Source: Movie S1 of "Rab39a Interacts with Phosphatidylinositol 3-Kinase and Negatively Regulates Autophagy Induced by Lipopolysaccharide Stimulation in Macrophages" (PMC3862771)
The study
The authors examine where Rab39a is found in macrophages and what it does in membrane trafficking, phagocytosis and autophagy, using fluorescent fusion proteins, knockdown, overexpression and binding assays.

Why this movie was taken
It is a fluorescence recovery after photobleaching (FRAP) test of how mobile Rab39a is on the phagosome. Mouse Raw264.7 macrophages expressing EGFP-Rab39a were allowed to take up latex beads for 2 h. The single greyscale channel is EGFP-Rab39a fluorescence, imaged on a confocal microscope (60x oil objective, 488-nm laser at low power). A latex bead-containing phagosome surrounded by EGFP-Rab39a was bleached at 4 s with a 410-nm laser for 300 ms, then followed at 2 s intervals. The file has 40 frames in one panel. The first and last frames show no clock, scale bar or mark for the bleached region; the scale and the total real duration are not stated.

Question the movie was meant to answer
How does EGFP-Rab39a fluorescence on the bleached phagosome behave over time after bleaching, and how mobile is the protein there?

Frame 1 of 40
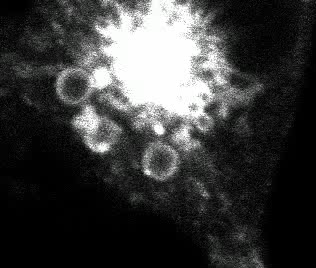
This Raw264.7 macrophage has swallowed latex beads, and EGFP-Rab39a already coats the membrane around several of them. At least two phagosomes show a thin, nearly continuous rim of Rab39a around a dark lumen, as expected if the protein sits on the cytosolic face of the membrane and the bead fills the inside. A third rim is uneven, with bright patches that could be vesicles docked on the phagosome or Rab39a-rich membrane domains. Most of the protein lies in a dense mass deeper in the cell, probably clustered perinuclear endosomes, lysosomes or Golgi membranes swollen in signal by overexpression; it is saturated, so its amount cannot be judged. Smaller bright bodies lie between this mass and the phagosomes, and could supply membrane to them.

Rabs in general hold membranes by lipid tails. In the GTP-bound form they recruit effectors; after GTP hydrolysis, GDI can extract them into the cytosol. The coming bleach will destroy EGFP on one phagosome without removing the protein. Any recovery must then come from unbleached Rab39a arriving from cytosol or by vesicle fusion, while a lasting dark rim would mean slow exchange. For now the rims are intact, giving the pre-bleach baseline.

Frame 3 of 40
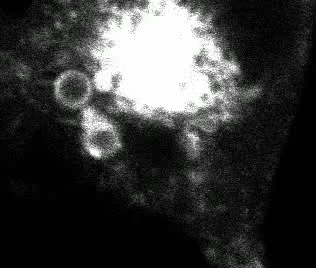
The phagosome between the central cluster and the cell's process has just lost its fluorescent Rab39a: its complete rim was present one frame before the bleach and is now indistinguishable from the dark surroundings. The speed, and the intact rims on the neighbouring phagosomes, point to EGFP destruction rather than Rab39a leaving the membrane. Bead, membrane and non-fluorescent Rab39a are presumably still there, occupying binding sites.

The bleach also darkened the cytoplasm around this phagosome and probably part of the adjacent vesicle cluster, so some nearby donor membrane was lost too. Freely diffusing cytosolic protein would normally refill such a zone within seconds; the remaining darkness suggests either very early sampling or that much of the local haze was Rab39a on small, slower membranes.

The small bright body beside this phagosome disappeared before the bleach, by moving out of focus or joining the central mass; fusion is not shown. The uneven third rim now encloses a clear dark lumen, supporting a phagosome with Rab39a-rich membrane attached.

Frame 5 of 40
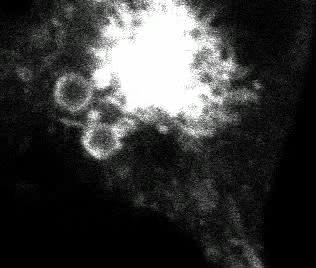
The bleached phagosome has not regained a Rab39a rim, roughly 4 s later if the frames follow the 2 s interval. Faint haze is returning to the darkened cytoplasm around it, so some unbleached Rab39a, soluble or on tiny vesicles, is probably reaching the area without yet building up visibly on the phagosome. That fits slow exchange at the membrane, though it is too early to separate slow from absent recovery.

Rab39a-bearing membranes nearby are moving much faster. The bright patch on the unevenly labelled phagosome splits into a separate small body and a patch on the shoulder facing the central cluster, while the rest of its rim becomes more even. This favours attached, mobile vesicles or tubules over fixed domains, at least for that patch; fusion remains unproven. A small bright body now sits at the margin of the bleached zone, a possible membrane donor, but no delivery is visible. The unbleached rims persist, so imaging is not simply erasing the signal.

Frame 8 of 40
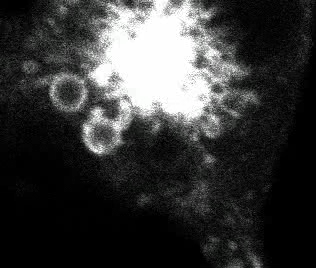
The bleached phagosome still shows no Rab39a rim about 10 s after the bleach, assuming 2 s per frame, although the surrounding haze has refilled to the level of unbleached cytoplasm elsewhere in the cell. A rounded dark area about the size of the original lumen remains where the phagosome sat, probably the bead excluding cytoplasm. Some mobile Rab39a thus seems to have reached the membrane's neighbourhood without binding visibly, so slow replacement looks more likely, though 10 s cannot exclude gradual recovery.

Membrane traffic has not stopped around it. The possible donor body at the margin of the bleached zone brightens, then becomes dim and diffuse without a rim forming, so it more likely left the focal plane or merged with the central cluster than delivered Rab39a. Beyond the zone, a thin extension from the cluster gives way to a small body that shifts only slightly, and a small ring-shaped compartment becomes distinct at the cluster's edge. Two Rab39a-positive arms on the neighbouring phagosome reshape around a dark gap, perhaps tubules or the membrane of another compartment. Whole carriers thus rearrange within seconds, while the unbleached rims persist.

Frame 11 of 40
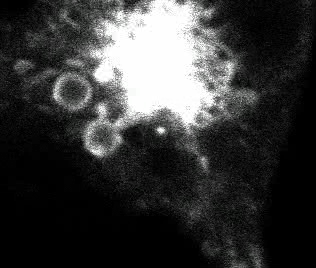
The bleached phagosome still has not rebuilt a visible Rab39a coat, roughly 16 s after the bleach if each frame is 2 s. The faint haze around it has not gathered into a rim, while neighbouring phagosomes keep theirs, so fast exchange with a cytosolic pool looks increasingly unlikely.

Vesicular supply remains possible. A compact, bright Rab39a body appears abruptly in the bleached zone beneath the central cluster, where only a diffuse patch lay one frame earlier. It probably entered the focal plane, or condensed from or budded off that membrane; nothing shows it fusing with the phagosome.

Elsewhere, the neighbouring phagosome's two arms reshape within seconds: the inner one becomes a short bridge toward the cluster, and the other a small knob. Tubules or docked carriers would explain this. Another body edges outward and then back at the end of a thin strand from the cluster, perhaps tethered by a tubule or moving along a microtubule.

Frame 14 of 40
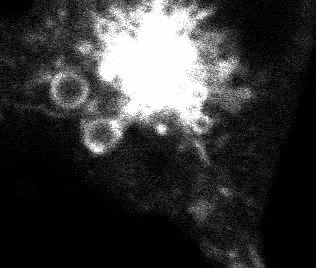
The bleached phagosome still has no Rab39a rim about 22 s after the bleach, assuming 2 s per frame, while both neighbouring phagosomes keep theirs. Most of its original Rab39a therefore seems not to exchange on this timescale, though slow recovery remains possible.

The compact body beneath the central cluster fades to a diffuse patch, then reappears bright in almost the same place. It is probably one compartment moving through the focal plane, which makes the earlier suggestion of new budding or condensation less likely. It has not visibly delivered Rab39a to the phagosome.

Elsewhere, the strand from the cluster loses the bright body at its end but persists, as a tubule would. A bright body then appears farther out in the cell's process and moves inward, slowly and then faster, probably by motor-driven transport along microtubules; whether it came from the strand cannot be traced. The knob between the intact phagosomes disperses as Rab39a brightens on the lower phagosome's cluster-facing shoulder, without showing fusion.

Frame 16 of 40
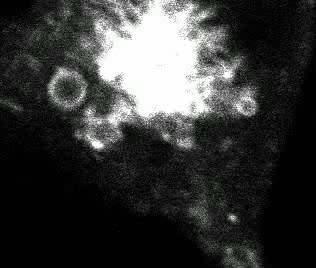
The bleached phagosome still has no recognisable Rab39a rim, about 26 s after the bleach at 2 s per frame, although Rab39a membranes close by rearrange within seconds. Hazy membrane and two bright bodies spread from the central cluster into the edge of the bleached zone, but no complete coat forms. Proximity alone evidently does not restore the signal, which fits limited exchange or little productive fusion.

The clearest movement is of the small ring-shaped compartment, which leaves the cluster's edge and travels outward, then turns, in two similar-sized steps. It keeps its Rab39a rim, so the protein rides with the organelle, probably pulled by motors. The nearby strand shortens to a blunt end and then a compact body, as a retracting tubule might.

The lower intact phagosome's rim becomes irregular as signal thickens toward the cluster, perhaps from focus shift or overlying carriers. The inward-moving body fades; the bright one farther out cannot be linked to it.

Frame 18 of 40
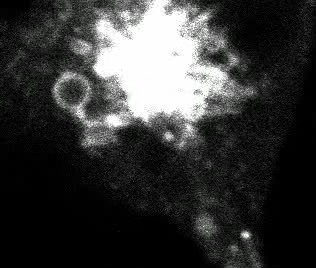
The bleached phagosome still has no distinct Rab39a rim about 30 s after the bleach, assuming 2 s per frame, while the upper intact phagosome keeps a crisp one as it shifts slightly toward its neighbour. This continues to favour little exchange of membrane-bound Rab39a. In the bleached zone, one of the two bodies beneath the cluster brightens and stays compact, and the other membrane reshapes into a partial arc. They do not join into a phagosome coat.

Traffic continues elsewhere. A bright Rab39a body moves steadily outward along the cell's process, consistent with motor-driven transport on microtubules. The small ring-shaped compartment is lost within one frame, leaving hazy projections from the cluster; it probably left the focal plane or came apart, and fusion cannot be shown.

The upper phagosome gains a tapered Rab39a projection that reaches its lower neighbour, perhaps a tubule or a docked carrier held between them. The lower phagosome loses its clear lumen and its bright outer patch, while its cluster-facing shoulder brightens. This supports movement out of the focal plane plus moving attached carriers, and makes the upper phagosome the better unbleached reference.

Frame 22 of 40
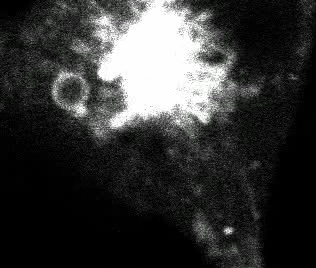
Rab39a still does not rebuild a rim on the bleached phagosome, about 38 s after the bleach if each frame is 2 s, so most of the bound protein continues to look slow to exchange. A dark area persists where the bead was, so the phagosome is probably still near the focal plane rather than simply lost from view. The two small bodies beneath the central cluster stay distinct briefly, then give way to diffuse haze without forming a coat.

The lower intact phagosome now loses its recognisable rim although it was never bleached, while the upper one stays sharp. This points to the lower phagosome itself moving up or down, rather than the whole cell drifting out of focus. The projection between the two shortens into a bright patch on the upper phagosome's lower edge, perhaps a docked carrier. The body on the lower phagosome's shoulder elongates over several frames and becomes continuous with the cluster, as a tubule or merging membrane might; fusion is unproven.

In the cell's process, the outward-moving body stalls, then shifts sideways and slightly inward, consistent with a pause and a change of motor or track.

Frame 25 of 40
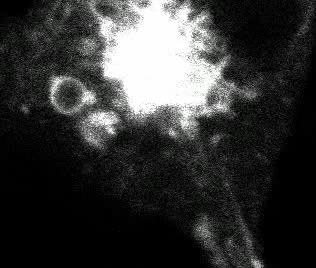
The bleached phagosome still carries no recognisable Rab39a rim about 44 s after the bleach (at 2 s per frame). The bead's dark outline is less distinct in the last two frames, so they test recovery less well. Hazy membrane and two small bodies again bulge from the central cluster into the bleached zone, without enclosing a dark lumen, so nearby supply still does not become a coat.

The lower intact phagosome regains a rounded outline, with Rab39a strongest on its cluster-facing side and no clear lumen. Its return beside a steadily sharp neighbour supports vertical movement of that phagosome rather than coat loss. The body that seemed continuous with the cluster separates from it and stays with the phagosome, so earlier contact was probably not lasting fusion. On the upper phagosome, the bright patch travels steadily around the rim to the cluster-facing side, as a carrier sliding along it or a rotating phagosome would produce.

In the process, a bright body appears progressively closer to the cluster, fast at first and then slower and dimmer. If it is the stalled one, it has reversed inward, probably by dynein. A long thin Rab39a strand also becomes visible along the process.

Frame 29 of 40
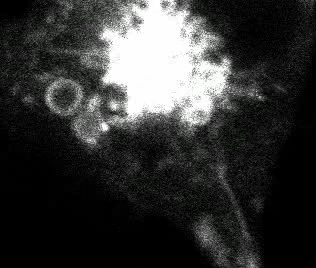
Rab39a still does not rebuild a coat on the bleached phagosome about 52 s after the bleach (at 2 s per frame), even though a carrier now comes close beside it. The bead stands out again as a dark, rounded area in the refilled cytoplasm, so the phagosome is probably in view. A small Rab39a body leaves the edge of the central cluster, slowly at first, brightens, then jumps outward to the bead's margin and fades to a faint smear. It may have left focus or dispersed. The margin brightens by only about 6% of the pre-bleach rim, unevenly, and passing carriers may account for this.

On the upper intact phagosome, the cluster-facing patch disappears from the rim, leaving a smooth, even coat, while separate bodies appear in the gap toward the lower phagosome. This favours a detachable carrier over phagosome rotation as the cause of the patch's earlier travel. The lower phagosome becomes a dim rounded outline again but keeps a compact bright body on its cluster-facing side throughout, probably a stably docked carrier.

In the process, a long thin strand persists and sharpens, perhaps a tubule along microtubules or a membrane fold.

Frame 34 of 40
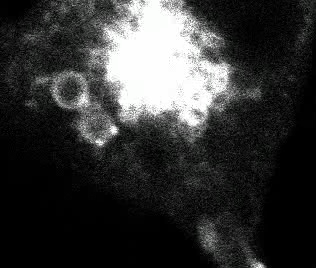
The bleached phagosome still has no recognisable Rab39a rim about 62 s after the bleach (at 2 s per frame), so most of the bound protein continues to look slow to exchange. The bead remains visible as a dark, rounded area while the cytoplasm around it becomes hazier, and its margin is no brighter than that haze. The missing coat is therefore unlikely to be only a phagosome out of focus. A compact, bright Rab39a body appears for a single frame close beside the bead. It probably crossed the focal plane or moved quickly through it, and no coat follows.

In the process, the long strand stays attached near the cluster, then vanishes over about three frames from its far end inward. That favours a retracting Rab39a tubule over a membrane fold, though tilting out of focus could look similar.

The two intact phagosomes shift together slightly toward the cluster, probably by motor pulling or a shared tether. Rab39a in their gap returns to the upper rim, shifts between the phagosomes, then returns again, as a mobile carrier would. The lower phagosome's compact body dims briefly but reappears in place, supporting stable docking.

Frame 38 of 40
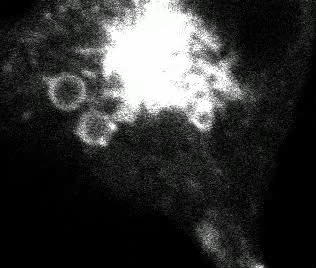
The bleached phagosome now probably leaves the focal plane: the bead's dark outline is still clear, without a Rab39a rim, one frame into this interval (about 64 s after the bleach at 2 s per frame), then fills in until haze covers the site at 70 s. Refilling cytoplasm cannot enter a bead, so upward or downward movement is the likeliest cause. The missing coat here no longer tests recovery; the earlier rimless outline does.

The lower intact phagosome regains a nearly complete rim around a darker lumen, probably as its midplane returns to focus. It cannot show that the bleached one is in focus, because the phagosomes move independently in depth.

The lower phagosome keeps two compact Rab39a bodies on its rim throughout, one facing the cluster, so stable docking seems likely. The upper one behaves differently: its rim patch gives way to a separate body in the gap, then to hazy extensions from the cluster, consistent with a detachable carrier. Its curved outer arm gives way to a separate body and then a small point, as a retracting or breaking tubule might.

Across the cluster, a small ring-shaped compartment sharpens at the edge. A faint strand toward the process appears only briefly, perhaps a tubule crossing the focal plane.

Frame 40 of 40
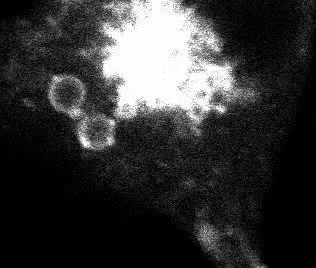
Rab39a has not visibly rebuilt the bleached phagosome's coat by the end of the movie, about 74 s after bleaching at 2 s per frame, but the bead's dark outline is also missing, so the phagosome is probably out of the focal plane. These last frames cannot show whether its membrane recovered. Both unbleached phagosomes end with clear rims, and the upper has faded only about 10% since the start, so imaging alone would not have erased a coat. Together with the earlier rimless outline, most phagosomal Rab39a appears immobile or exchanges over more than about a minute. Stable, effector-bound Rab39a protected from GDI could explain it, but nucleotide state is not tested here.

Carriers still move nearby. Within one frame the upper phagosome loses its outer point, and a diffuse patch appears in the gap, then narrows into a compact bridge to the lower phagosome; this could be a shared tether or a trapped vesicle, not proven fusion. The lower phagosome's bright spots shift the same way around its rim, then change little, suggesting a brief roll with its carriers attached. The small ring-shaped compartment loses its distinct outline among several small dark lumens at the cluster's edge.

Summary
Rab39a coats membrane around latex beads in this macrophage, alongside a dense, probably perinuclear cluster of Rab39a membranes; in HeLa cells, Rab39a marks late endocytic multivesicular bodies concentrated near the nucleus (PMC6480249). Like other Rabs, it presumably stays through lipid anchors and effector binding, so a bleached coat can recover only if unbleached protein arrives from cytosol or by vesicle fusion. One phagosome has a complete rim in frame 1 and none by frame 3, just after the 4 s bleach, while its neighbours stay coated. Times below assume 2 s per frame. The darkened cytoplasm around it refills to the level of unbleached cytoplasm within about 10 s, but no coat forms. The bead then shows as a dark, rounded area without a rim in most frames until about 64 s; afterwards this outline disappears, so the phagosome probably left the focal plane. Meanwhile Rab39a carriers move in the cell's process, strands extend and shorten, and bodies come close to the bleached phagosome without visibly fusing. The upper intact phagosome keeps its rim; the lower one fades around 30–38 s and later returns, probably by moving vertically, since its neighbour stays sharp. Organelles and soluble or small-vesicle Rab39a thus move within seconds, while Rab39a on the bleached phagosome is not visibly replaced.

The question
EGFP-Rab39a shows no recognisable rim recovery for about 64 s after bleaching, so the phagosomal pool appears largely immobile or slow to exchange. Frames 1 and 3 show the loss; frames 8, 18, 29 and 35 show the missing coat. Around the dark bead outline, any rim stays within about 6% of its pre-bleach signal above the haze in averaged frames near 46–64 s, while the upper unbleached rim fades only about 10% over the movie. The movie answers the first part clearly, and mobility only partly. Because the whole rim was bleached, it tests replacement from outside, not diffusion along the membrane. Lost donor membrane could hide weak recovery, the bead's position is inferred from its dark outline, and frames 38–40 no longer show it. An immobile fraction needs repeats, a bead image and longer recording.

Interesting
1. Rab39a bodies persist on the lower phagosome's rim (frames 29–40), whereas a patch on the upper one travels around the rim and is lost. Some carriers may be stably tethered and others only briefly docked. Moderate confidence; volume imaging with a bead or membrane marker, plus tether knockdown, would test this.

2. A long thin Rab39a strand in the process (frame 29) disappears from its far end by frame 34. It may be a tubule retracting along a microtubule, perhaps carrying cargo. Low to moderate confidence, since tilt or a membrane fold could look similar; image it with labelled tubulin and a lysosomal dye, with and without nocodazole.

3. Rab39a bodies come close beside the bleached bead's outline (frames 28 and 33) without a coat appearing, so fusion or Rab39a transfer may be restricted at this stage. Low confidence, as single-plane contact is uncertain and bleached carriers would be invisible; photoactivate Rab39a in the cluster, follow a content-mixing reporter, and compare GTP-locked and GDP-locked mutants.

